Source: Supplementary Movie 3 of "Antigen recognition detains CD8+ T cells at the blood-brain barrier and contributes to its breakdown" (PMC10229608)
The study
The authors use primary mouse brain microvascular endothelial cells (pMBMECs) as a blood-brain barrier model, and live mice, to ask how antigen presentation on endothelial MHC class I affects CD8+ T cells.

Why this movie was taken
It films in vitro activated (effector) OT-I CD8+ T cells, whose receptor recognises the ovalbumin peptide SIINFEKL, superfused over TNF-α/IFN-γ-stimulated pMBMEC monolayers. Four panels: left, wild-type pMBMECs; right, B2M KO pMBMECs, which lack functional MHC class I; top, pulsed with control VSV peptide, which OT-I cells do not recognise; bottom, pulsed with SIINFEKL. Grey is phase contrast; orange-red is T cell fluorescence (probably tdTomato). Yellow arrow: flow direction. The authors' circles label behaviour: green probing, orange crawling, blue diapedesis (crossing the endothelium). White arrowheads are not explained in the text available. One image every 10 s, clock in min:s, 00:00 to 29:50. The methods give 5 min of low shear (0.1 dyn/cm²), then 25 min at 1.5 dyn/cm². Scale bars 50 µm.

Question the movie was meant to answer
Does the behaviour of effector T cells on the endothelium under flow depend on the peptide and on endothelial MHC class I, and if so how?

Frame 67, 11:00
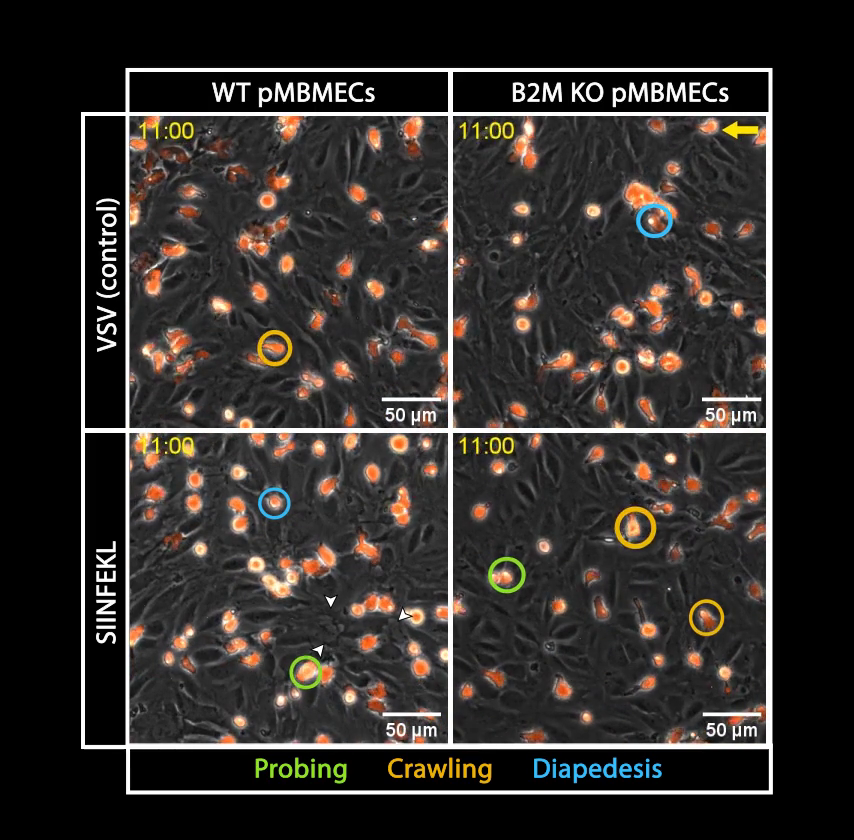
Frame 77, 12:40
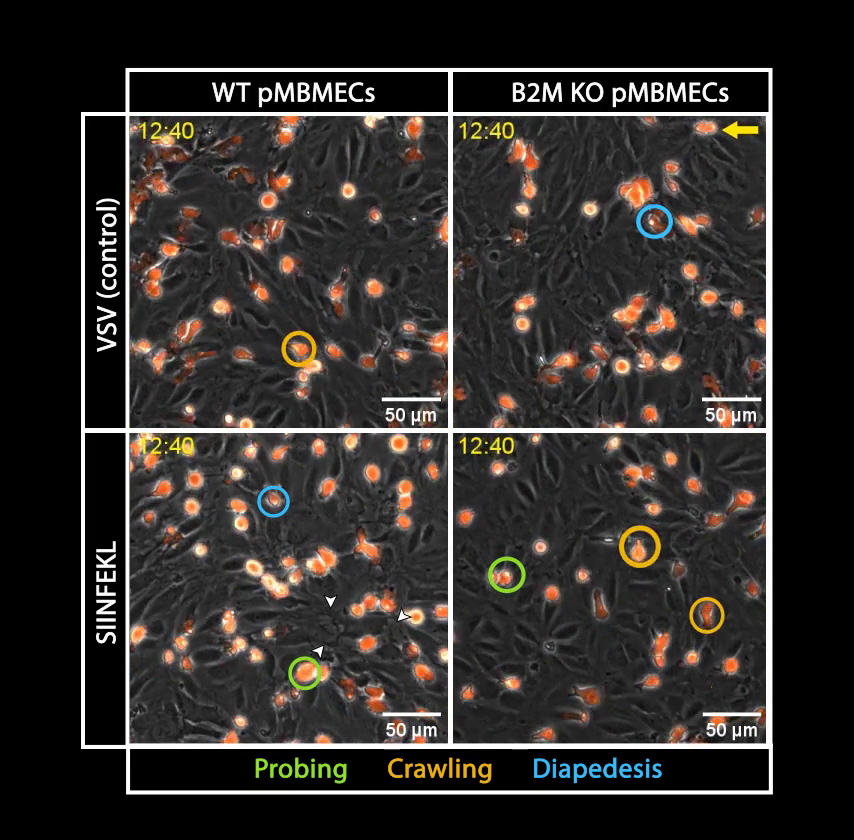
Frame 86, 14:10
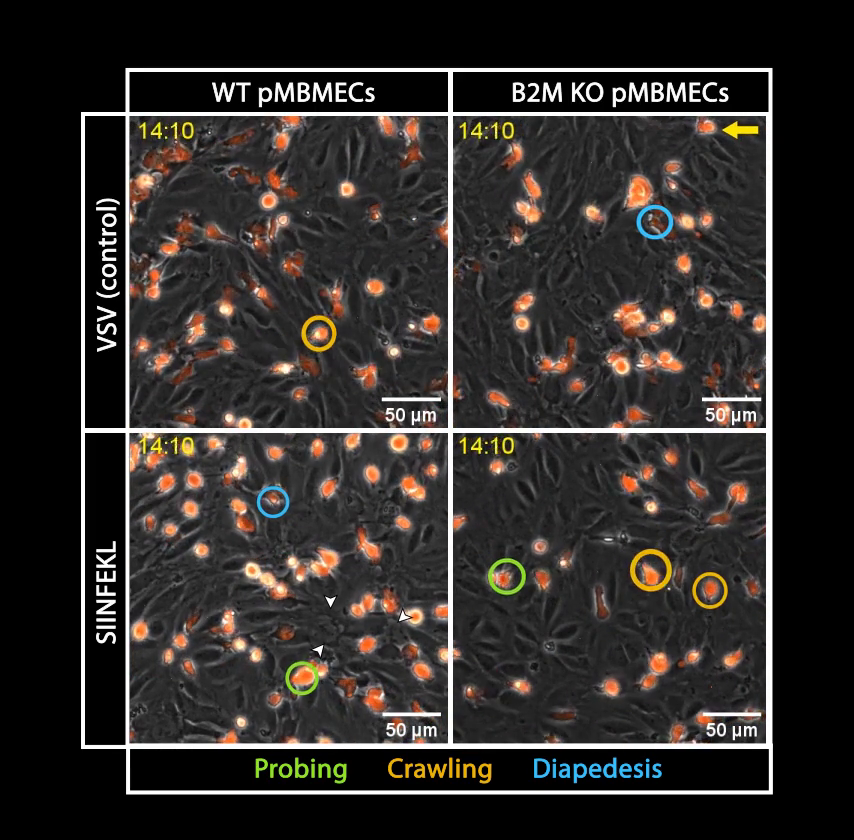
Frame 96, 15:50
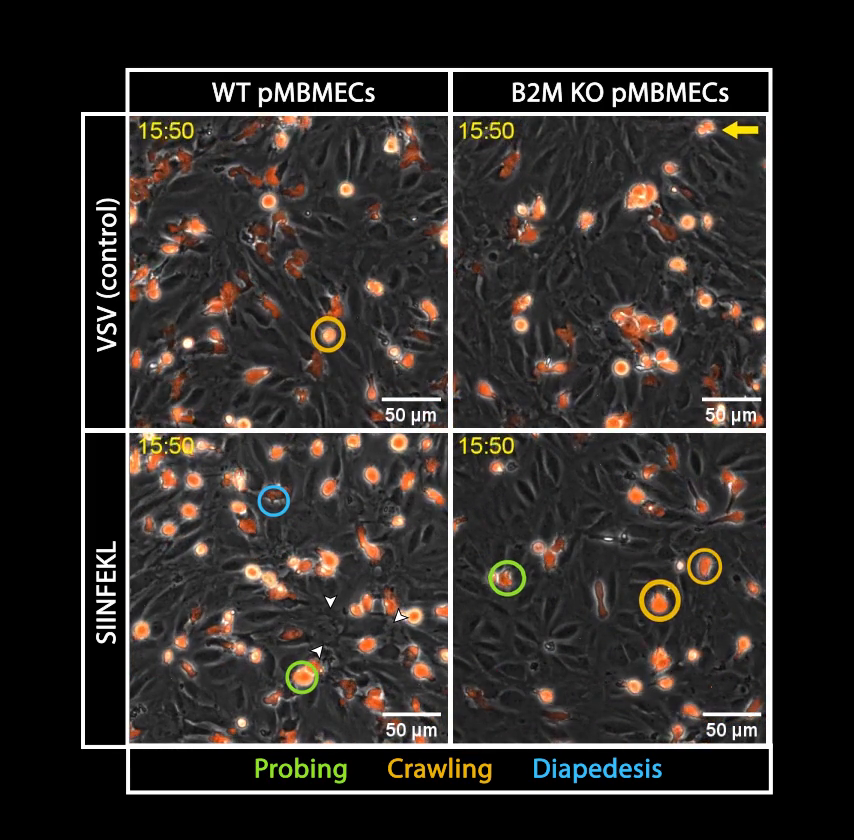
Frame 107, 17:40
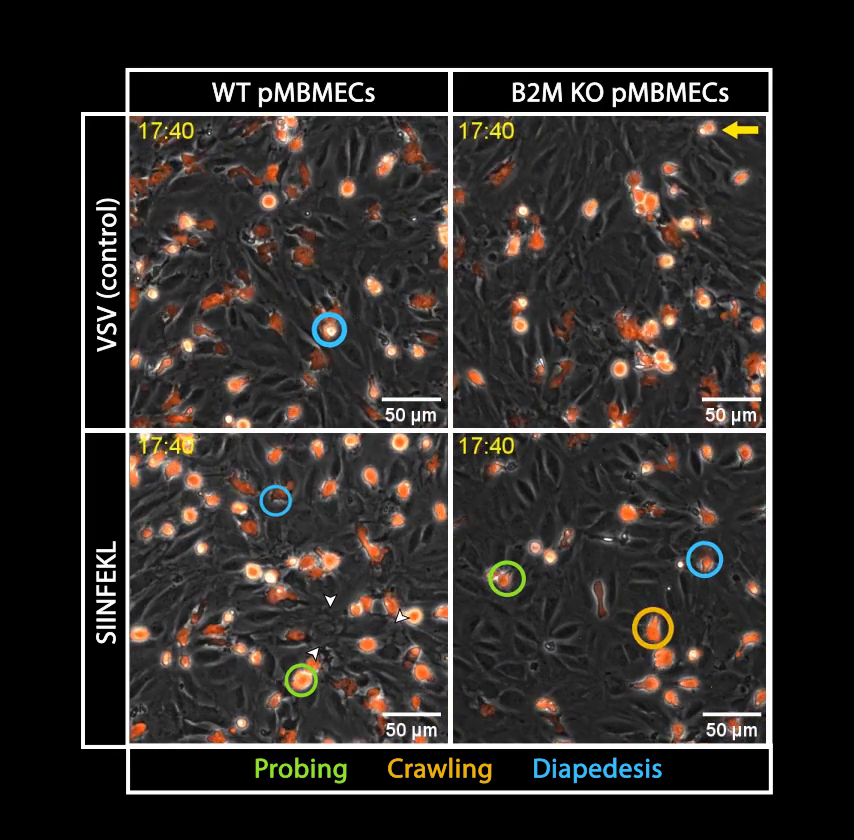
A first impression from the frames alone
Endothelial injury is confined to one patch although arrested T cells cover most of the antigen-presenting monolayer. The frames show dozens of nearly immobile OT-I cells across WT/SIINFEKL. Ragged texture, vesicles, pale gaps and a retracted dark profile develop mainly in one relatively T cell-poor patch. From 17:40 to 25:00, about 37% of its free surface changed in my earlier measurement, against 1-4% in patches elsewhere in that chamber. Presentation and arrest are known to precede cytotoxicity, but here arrest alone does not predict where injury appears. Possible explanations (inference) are uneven peptide-MHC class I on endothelial cells, a need for several hits on one spindle-shaped cell, or a locally weak monolayer.

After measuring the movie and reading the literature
Killer T cells damage vessel-lining cells in patches
When killer T cells stop on brain-vessel cells that show them their target, damage starts in scattered patches while most cells near a stopped T cell still look intact; this film shows one large patch, and the same paper outlines several in a sister film.

The cause of the damage's position is untested: this movie cannot count T cells per endothelial cell, and the nearest measurable test came out negative. Arrested sites exceed 20% local change in 3 of 41 cases, against 12% of random places in the same panel.

What is seen is one torn patch in one field. Debris appears near the lower arrowhead at 9:30-11:00; strands retract and gaps open between about 18 and 22 minutes and then persist. With T cells masked and no drift, changed surface in the patch rises from 5% to 43% between frames 60 and 130, while the rest of the panel goes from 2% to 10%. Its largest changed region, 800 pixels, exceeds that of all three other panels, 106 to 323. The score alone does not identify injury, since moving T cells produce high values in controls.

The first reader was right that arrest does not mark the damaged place: 38 of 41 arrest sites lack marked change. Two parts fail. The patch is not meaningfully T cell-poor: its occupancy is at the 41st percentile, and arrested cells border it. It is probably not the only site: two or three smaller ones are visible by eye, though unblinded and weak in the change map.

This is already published. The legend says these arrowheads mark disruption by OT-I cells. Fig. 4H outlines separate damaged areas at 15 minutes with arrested T cells outside them, merging later, and Movie 4 shows it. 'Confined to one patch' thus most likely reflects a small field filmed early. Naive T cells on the same pulsed endothelium cause none, and the authors report none with granzyme B-deficient OT-I cells, so spontaneous failure alone is unlikely, although the site was grainy from the start.

Movie 6 does not settle the mechanism. Seven of eight T cell-contacted, presentation-competent islands keep at least 71% of their area for an hour, so competence alone does not decide. One of 21 clearly dies, after contact with few T cells, which does not favour many hits. The correlations (rho -0.50, p 0.02 and rho -0.38, p 0.09) are confounded by T cells hiding the green signal.

Contact that often fails to kill is established for other targets (PMC8410835; PMC7793284), and uneven antigen uptake by brain endothelium is reported (PMC4457820). I score this low. A per-cell contact count with junction and caspase reporters would decide what is left.

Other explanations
(1) Uneven peptide-MHC I between endothelial cells: untested here, about 20% as main contributor. Presence/absence of MHC I is not sufficient in Movie 6 (7 of 8 contacted competent islands largely persist); level is unknown. 
(2) Locally weak monolayer: about 20% as contributor. For: lower-arrowhead site and patch centre already grainy at f1-6, and damage is not enriched at arrested T cells. Against: grainy spots with naive T cells stay stable. 
(3) Several hits per cell: untested. Movie 6 occupancy v kept GFP rho -0.50, p 0.02, but mean T cell number v kept rho -0.38, p 0.09 (n 21), confounded by T cells hiding GFP; the one clear death has few T cells. Not supported. 
(4) Mechanical spread from one dying cell to neighbours: fits strands with no T cell on top; untested. 
(5) Drift, focus, labels or T cell motion: rejected for the patch, but T cell motion inflates scores elsewhere.

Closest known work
PMC10229608 (source, opened) is nearest: same observation, drawn as patches in Fig. 4H. Left over: only the unasked question of which contacted cell fails first, and the count that 38 of 41 arrest sites lack marked change. 
PMC8410835 (opened, passages): OT-1 CTL on tumour/fibroblast targets; 60-70% or >90% of single conjugations end in survival; sublethal hits add up. Same principle that contact is not death; other target, no flow. 
PMC7793284 (opened, passages): modelling; death probability rises with contact number. 
PMC4457820 (opened, passages): CD8+ T cells kill cross-presenting mouse brain endothelial cells; antigen uptake 'quite heterogeneous'; endpoint images. 
PMC7386628 (search abstract only): heterogeneous, delayed killing by multiple-hitting T cells.

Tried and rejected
Tile-wise occupancy v change: rho 0.40-0.74 in all 4 panels, also without antigen, so T cell edges contaminate it; not used. Windowed score and ring score as injury detectors: not specific. Movie 2 KO/VSV (46% window, panel median 20%) looks like whole-panel change; discarded. Movie 4 automatic patch counts (15-38) include texture; several foci rest on frames and Fig. 4H. Movie 6 GFP ratio: id46 (73% kept, no T cells) and id20 (68%) look attached and not lost by eye, so the readout has false loss. I withdraw my earlier use of it as weak support for multi-hit killing.

